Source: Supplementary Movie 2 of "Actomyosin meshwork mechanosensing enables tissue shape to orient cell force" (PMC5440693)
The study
The authors change the shape of the embryo or of its contractile ventral tissue in Drosophila, and examine cell shape, myosin and tension during gastrulation. In normal embryos a strip of ventral cells constricts apically and folds inward along the anterior-posterior axis.

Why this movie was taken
It gives individual examples of gastrulation under two perturbations, one live embryo per panel. Top: Spn27A-RNAi, maternal knockdown of an inhibitor of ventral fate, so more cells around the circumference adopt ventral fate. Bottom: Fat2-RNAi, knockdown in the somatic cells of the mother's ovary, which gives rounder, shorter embryos. There is no control panel. Magenta is Gap43::mCherry (plasma membrane, cell outlines); green is sqh::GFP (myosin II regulatory light chain). Images are maximum-intensity projections of the apical signal. Embryos were mounted ventral side up; the paper's en face figures have anterior left. Each panel has its own clock: both start at 0 min, and the last frame reads 18 min (top) and 28 min (bottom). No scale bar is visible in the frames supplied.

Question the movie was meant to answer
How do the tissue surface, cell shapes and myosin change over time in each of these embryos?

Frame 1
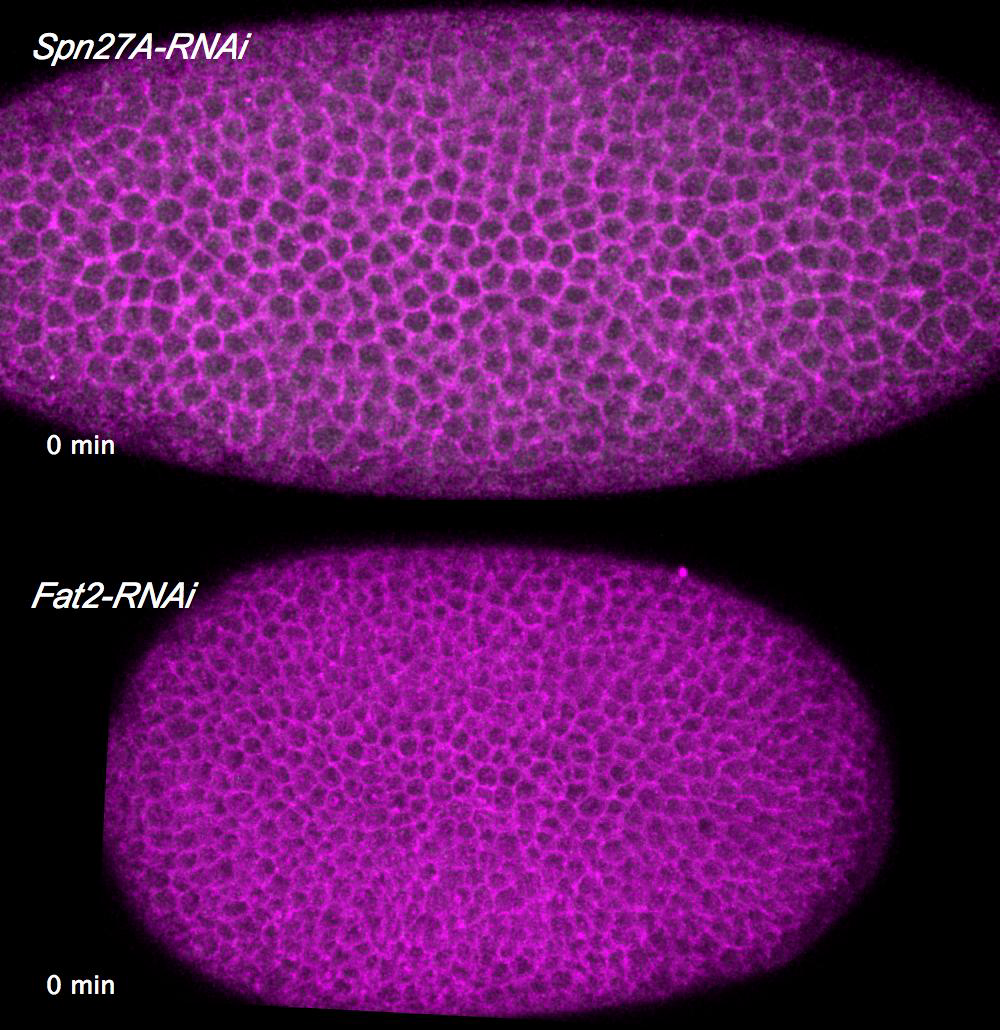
The epithelium here is the ventral face of the Drosophila blastoderm, a single layer of cells around the yolk. In normal embryos, graded Toll/Dorsal signalling switches on Twist and Snail in a ventral strip. Those cells activate Rho at their apices, where myosin II pulls on an actin meshwork anchored to adherens junctions. Because the junctions link the cells, the pull spreads across the tissue. Earlier work found more tension along the long axis of the strip, so cells narrow mainly across it and the sheet folds lengthwise. The two perturbations ask whether this directionality comes from geometry. Losing Spn27A, a serpin that limits Toll activation, widens the contractile domain in an elongated embryo. Losing Fat2 from the follicle cells impairs egg elongation, leaving a rounder embryo whose ventral patterning is probably near normal.

Both tissues are still before constriction. Gap43 outlines a continuous sheet of small, rounded-to-polygonal apices, with no furrow and no obvious patch of constricted cells. Myosin has not gathered into apical foci or fibres; sqh is only faint and diffuse, slightly more evident in the Spn27A embryo. The shape difference is already plain, with the Fat2 embryo short and blunt, but the widened ventral fate cannot be seen until cells contract.

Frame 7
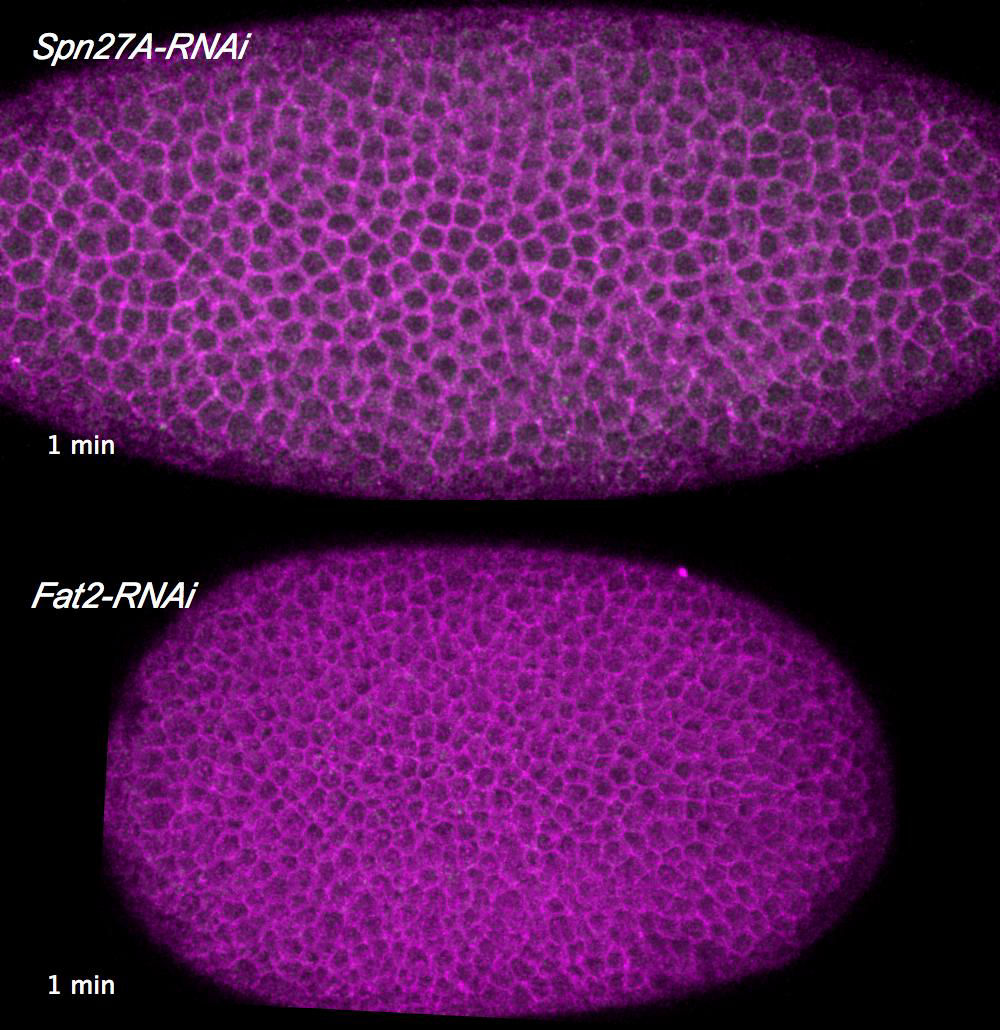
Both tissues appear to be finishing the step from cellularized blastoderm to taut epithelium, but neither has started to constrict. In the Spn27A embryo, the rounded apices with broad Gap43 borders become more polygonal over about a minute, with thinner, sharper borders and cells meeting along straighter edges. The change is gradual and spread over much of the visible face. The Fat2 embryo shows a weaker version, its outlines becoming finer and more even.

Probably the domed apices are flattening and neighbours are coming into closer apical contact. In normal embryos, ventral cells flatten just before constricting, as their adherens junctions move apically, which would give myosin an anchored network to pull on. A slight shift in the apical layer sampled by the projection could also sharpen the outlines.

Apical myosin is only starting to gather. Most sqh is still diffuse, but the first dim specks appear, mostly within the middle of the Fat2 embryo's visible face and more thinly scattered in the Spn27A embryo. The cells show no consistent shrinkage or elongation along either axis, so these specks are not yet pulling enough to reveal a direction of tension.

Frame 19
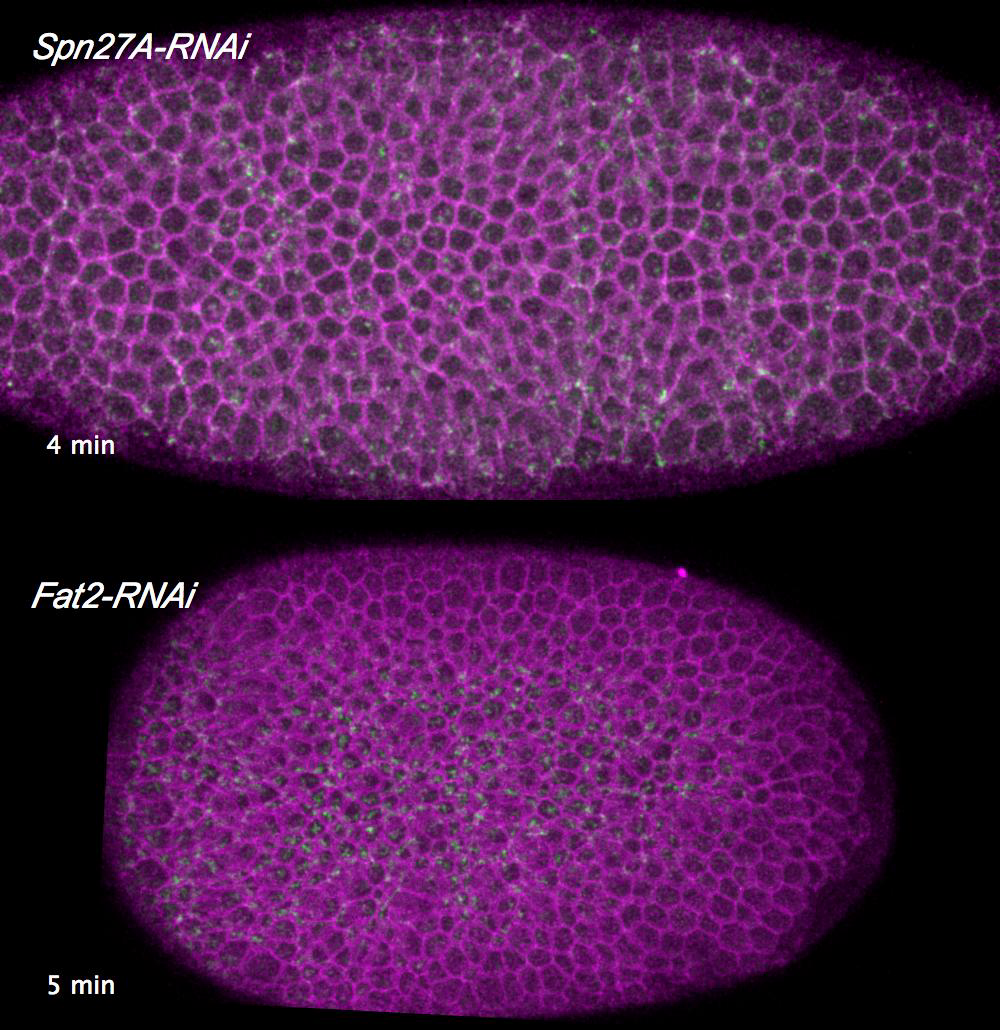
Both tissues have switched on apical myosin, the first step of constriction. From about 2 min, sqh gathers into small foci that multiply and brighten. In normal ventral cells, Twist and Snail targets such as Fog, T48 and Mist bring RhoGEF2 to the apex, where it activates Rho (PMC7717907); Rho-kinase then activates myosin in pulses. That pathway is probably starting here.

The foci map where contractile fate lies. In the Fat2 embryo they fill a broad ventral zone, many of them within the apices, with lateral and posterior cells almost free of them, which supports a bounded ventral domain despite the rounder shape. In the Spn27A embryo the foci reach both visible flanks with no clear lateral limit, the first sign here of widened ventral fate. They start unevenly, more numerous on one flank at 2–3 min before the rest catches up, and the brightest sit mainly on cell borders and corners, with dimmer ones inside the apices.

Myosin has not joined into fibres across cells, and most apices remain rounded or polygonal. Fat2 cells posterior to the domain have already shifted slightly toward it, but neither embryo shows a furrow.

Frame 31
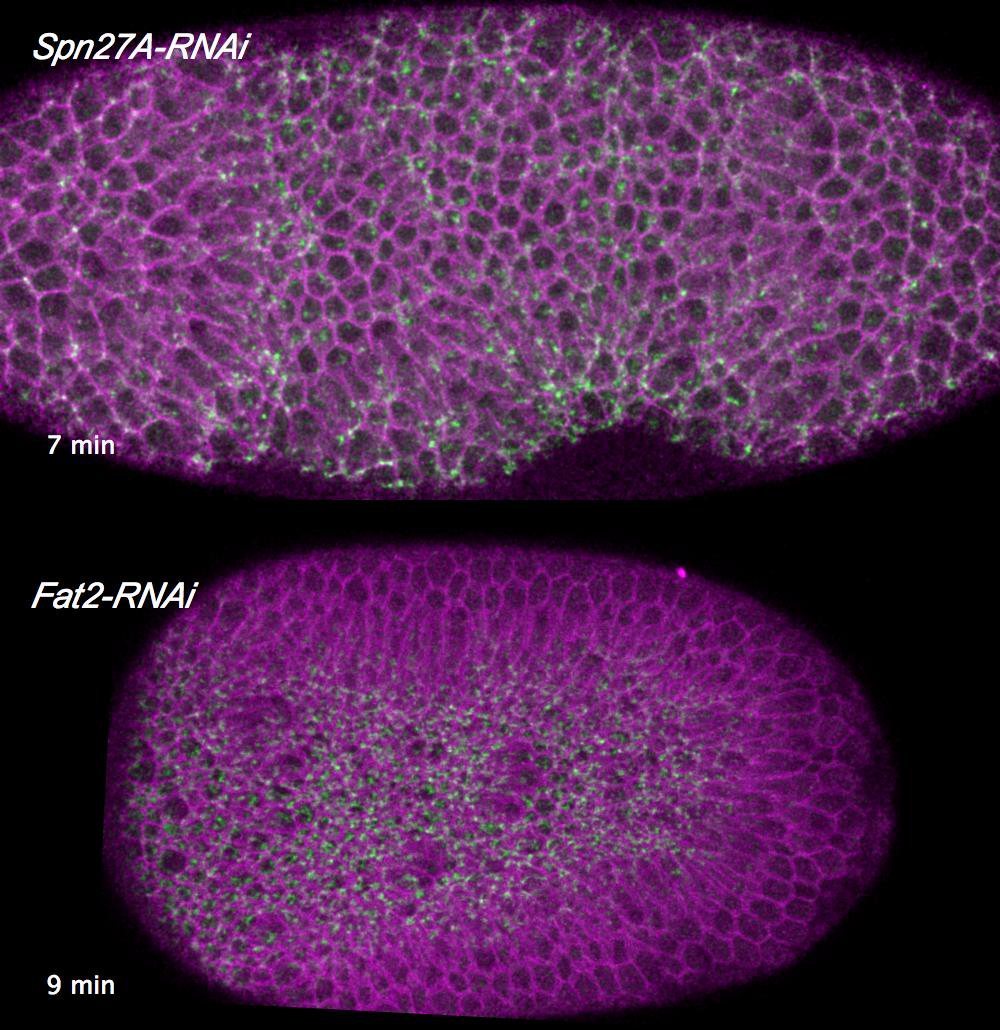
Both tissues now turn myosin pulses into tissue-scale pulling, but in different patterns. In the Fat2 embryo, sqh foci fill the ventral domain densely and its apices become small and crowded. Myosin-poor lateral cells are drawn out toward the domain around the circumference, while posterior cells are drawn out along the long axis and move anteriorly by about 3% of embryo length. Contraction thus pulls neighbours along both axes, as expected if the rounder shape makes resistance more equal, although no furrow has formed.

In the Spn27A embryo, contraction is uneven. From about 5–6 min one flank dips inward and the notch deepens, with the brightest sqh at its rim and nearby cells stretched toward it. Meanwhile tissue from both ends begins to move toward mid-embryo, and cells elongate beside myosin-rich patches, many along the long axis anteriorly, while mid-ventral cells stay largely polygonal. With contractile cells spread so widely, neighbours probably pull against each other, so small differences in strength or timing decide which yield. The notch is probably early infolding, since a shallow apical projection loses tissue that sinks.

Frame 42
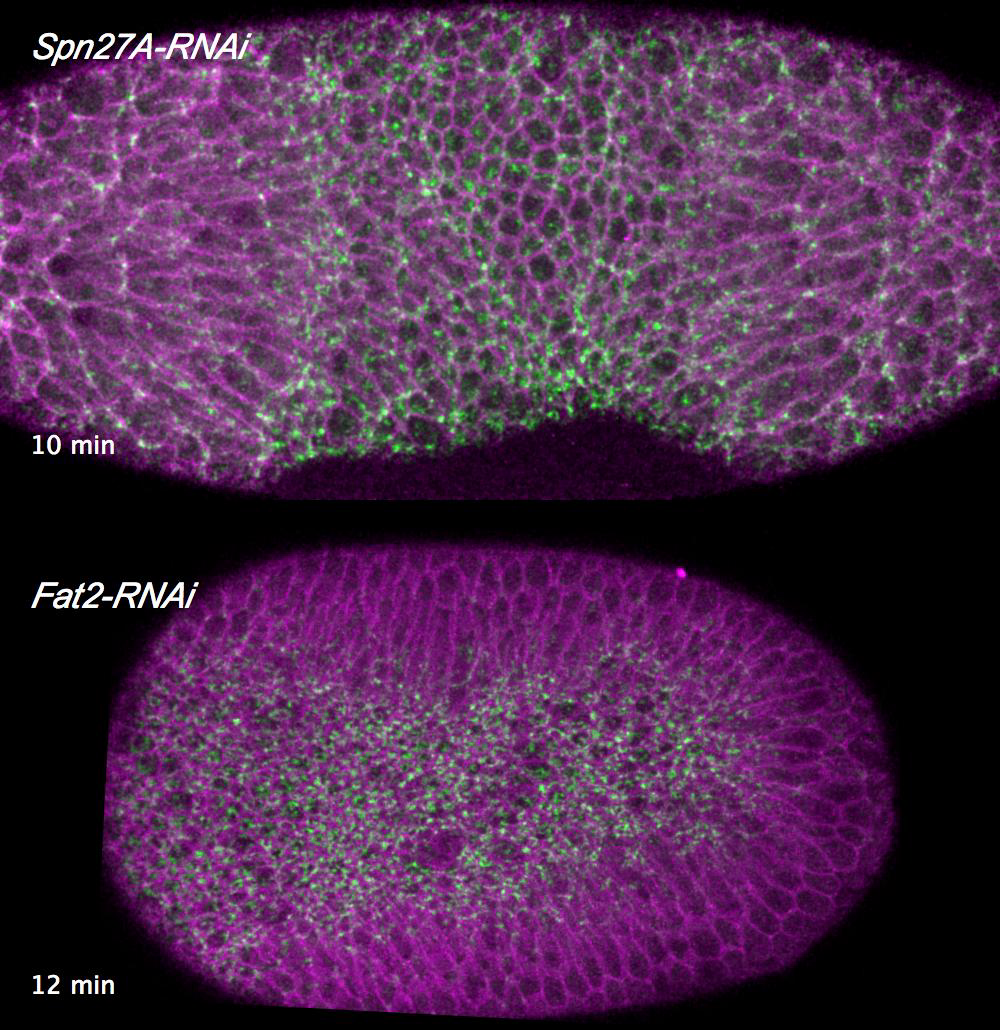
The Spn27A embryo now resolves its uneven pulling into a lengthwise contraction of its middle. Myosin intensifies in a broad mid-embryo belt spanning the visible circumference, while cells anterior and posterior to it, which also carry some sqh, stretch along the long axis and keep moving toward the belt. With contractile fate on both flanks, there is probably little passive lateral tissue to be drawn in, so the ends yield instead. Many belt cells are still polygonal, so they have shortened less than the stretched cells have lengthened. The notch spreads anteriorly, mostly after 9 min, without deepening much, so a length of the flank is probably sinking from the apical projection, although buckling into a furrow is not yet resolved.

The Fat2 embryo starts to lose its lengthwise pull. Its ventral apices stay small, crowded and rich in sqh foci, and lateral cells on both sides are still drawn inward and become more slender. Posterior cells remain stretched along the long axis, but they stop approaching the domain and begin to drift back toward the pole. Something on the posterior side is probably now pulling harder than the ventral domain. A few larger apices persist, perhaps constricting late or being stretched by neighbours. There is still no fold.

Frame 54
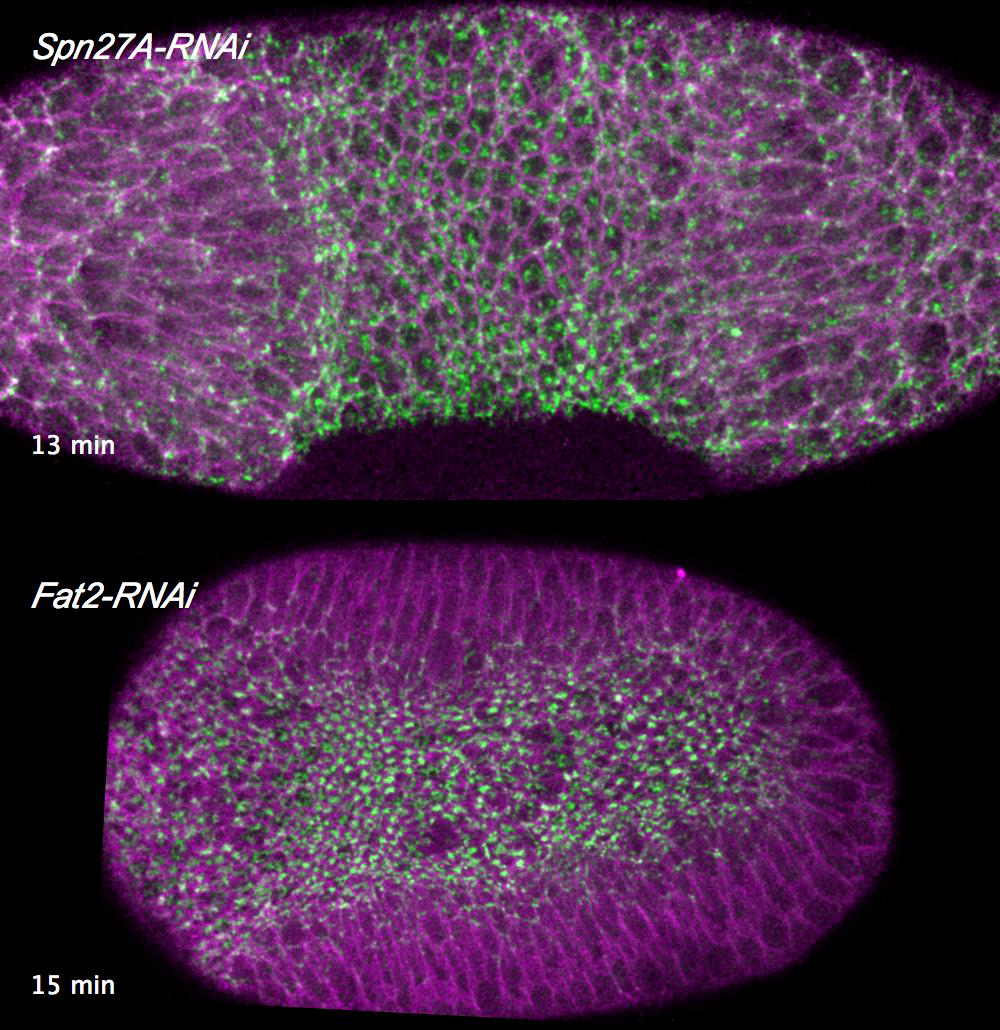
The Spn27A embryo is concentrating its pull at the edges of the contracting belt. At the anterior edge, myosin gathers steadily into a circumferential band of small, crowded apices, with a fainter counterpart posteriorly, while cells anterior to it stay stretched lengthwise. Inside the belt, most cells remain polygonal with brighter apical sqh, so they are probably pulling against equally contractile neighbours. The ends stop feeding the belt: their inward movement slows and, from about 12 min, posterior tissue moves back toward its pole, so the stretched cells there are held between two opposing pulls. The flank notch extends into an even edge along the belt, lined with myosin, as more flank tissue leaves the apical projection.

In the Fat2 embryo, scattered foci consolidate into larger, brighter spots, roughly one per small apex, suggesting that pulses are giving way to sustained apical myosin. The domain narrows as lateral cells lengthen, but it also extends toward the posterior pole, as posterior tissue travels about 3–4% of embryo length that way. Net shortening is therefore only across the domain, while its posterior part lengthens. In normal embryos, posterior gut infolding pulls the trunk posteriorly (PMC4636290); the same pull may act here, though the pole is out of view. The surface still shows no furrow.

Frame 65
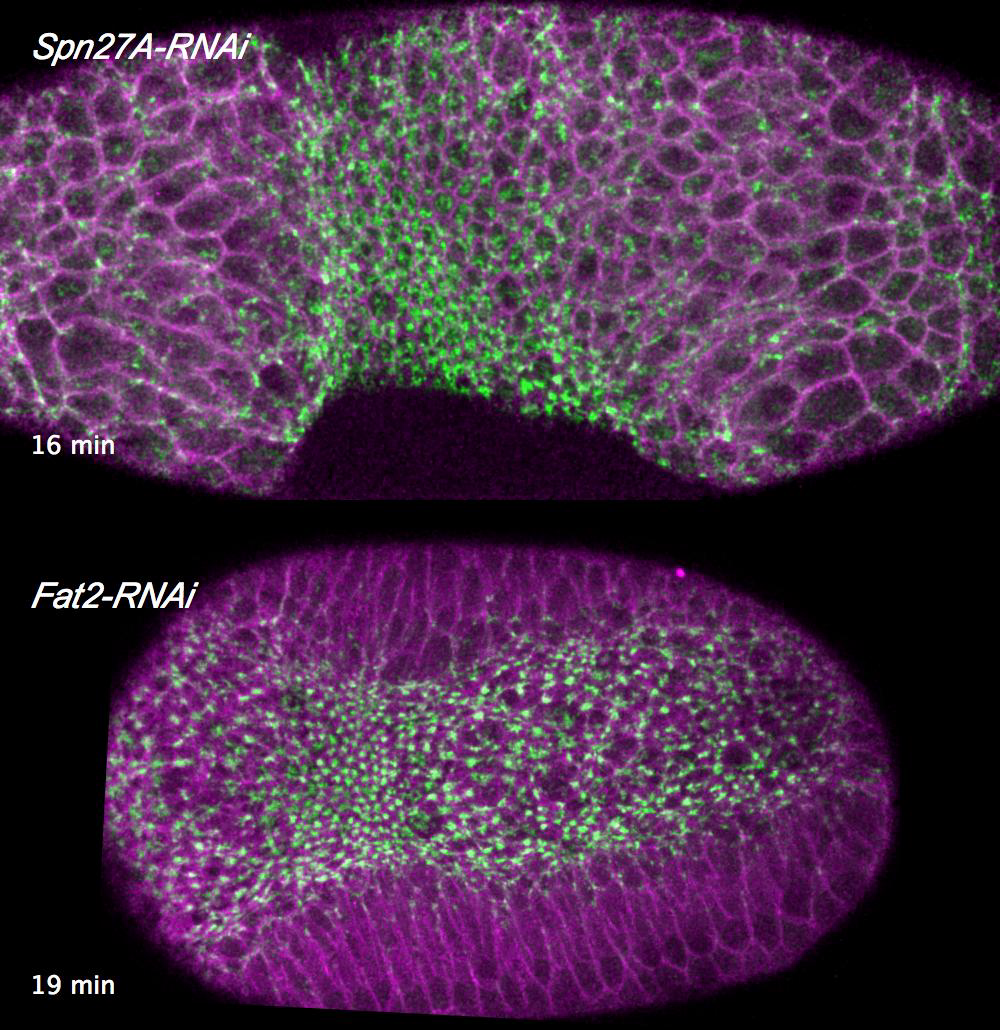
The Spn27A embryo lets one part of its contractile tissue win at the expense of the rest. Belt cells shrink and their apical sqh brightens, most strongly in the anterior half beside the notch, which deepens there as the opposite flank also dips inward. The faint posterior band of crowded cells does not persist. Tissue near both poles moves outward, away from the belt, and between the two many stretched apices widen into large polygons beside small, myosin-richer neighbours, mainly after 14 min. Weaker cells are probably being expanded by opposing pulls, but their rounder shape suggests that lengthwise stretch is also easing; mitotic rounding could contribute.

The Fat2 embryo likewise becomes uneven. Mid-anteriorly, its domain narrows into a waist of small, regular apices, each with a bright sqh spot. Most of this narrowing comes from one flank, whose cells keep moving in, while the other flank has nearly stopped. Posteriorly, contractile cells travel on toward the pole and many apices enlarge, while the stretched cells beyond them mostly leave view. Narrowing at the waist may push tissue posteriorly, but the enlarging apices fit better with a pull from around the pole. Some sqh now aligns along the domain's margin, but no midline furrow is visible.

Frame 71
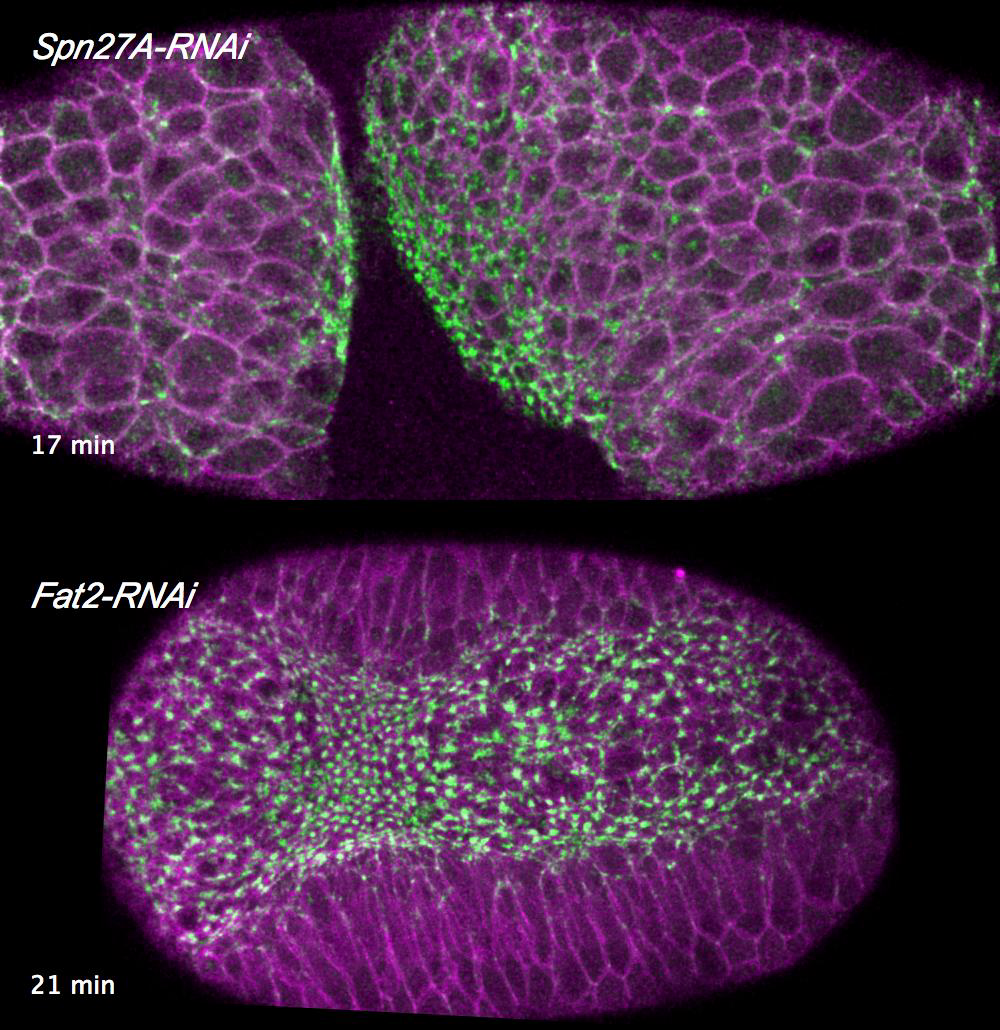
The Spn27A embryo now goes from slow contraction to rapid infolding around its circumference. Within about a minute, the flank notch deepens across the belt while the opposite flank dips to meet it. The myosin-rich bridge between them narrows, then leaves the apical projection between the last two frames. Smooth, myosin-lined rims on both sides suggest that the belt's anterior half folded inward rather than tearing, though the shallow projection cannot show the depth. The anterior tissue, which had been drifting toward its pole, turns and advances toward the cleft, and many of its lengthwise-stretched apices become rounder. Infolding has probably overcome the pull from the anterior end and relieved the stretch in these cells. Such an abrupt collapse is probably a mechanical instability: in normal embryos the ventral furrow also forms abruptly although myosin rises smoothly, as in buckling (PMC9187723).

The Fat2 embryo changes modestly. Its waist stays packed with small apices, myosin aligns more clearly along the curved margins, and lateral cells remain drawn out. Tissue behind the waist keeps moving toward the posterior pole. Anterior and posterior to the waist, many apices stay large, with some foci joining into short strands. No furrow is visible.

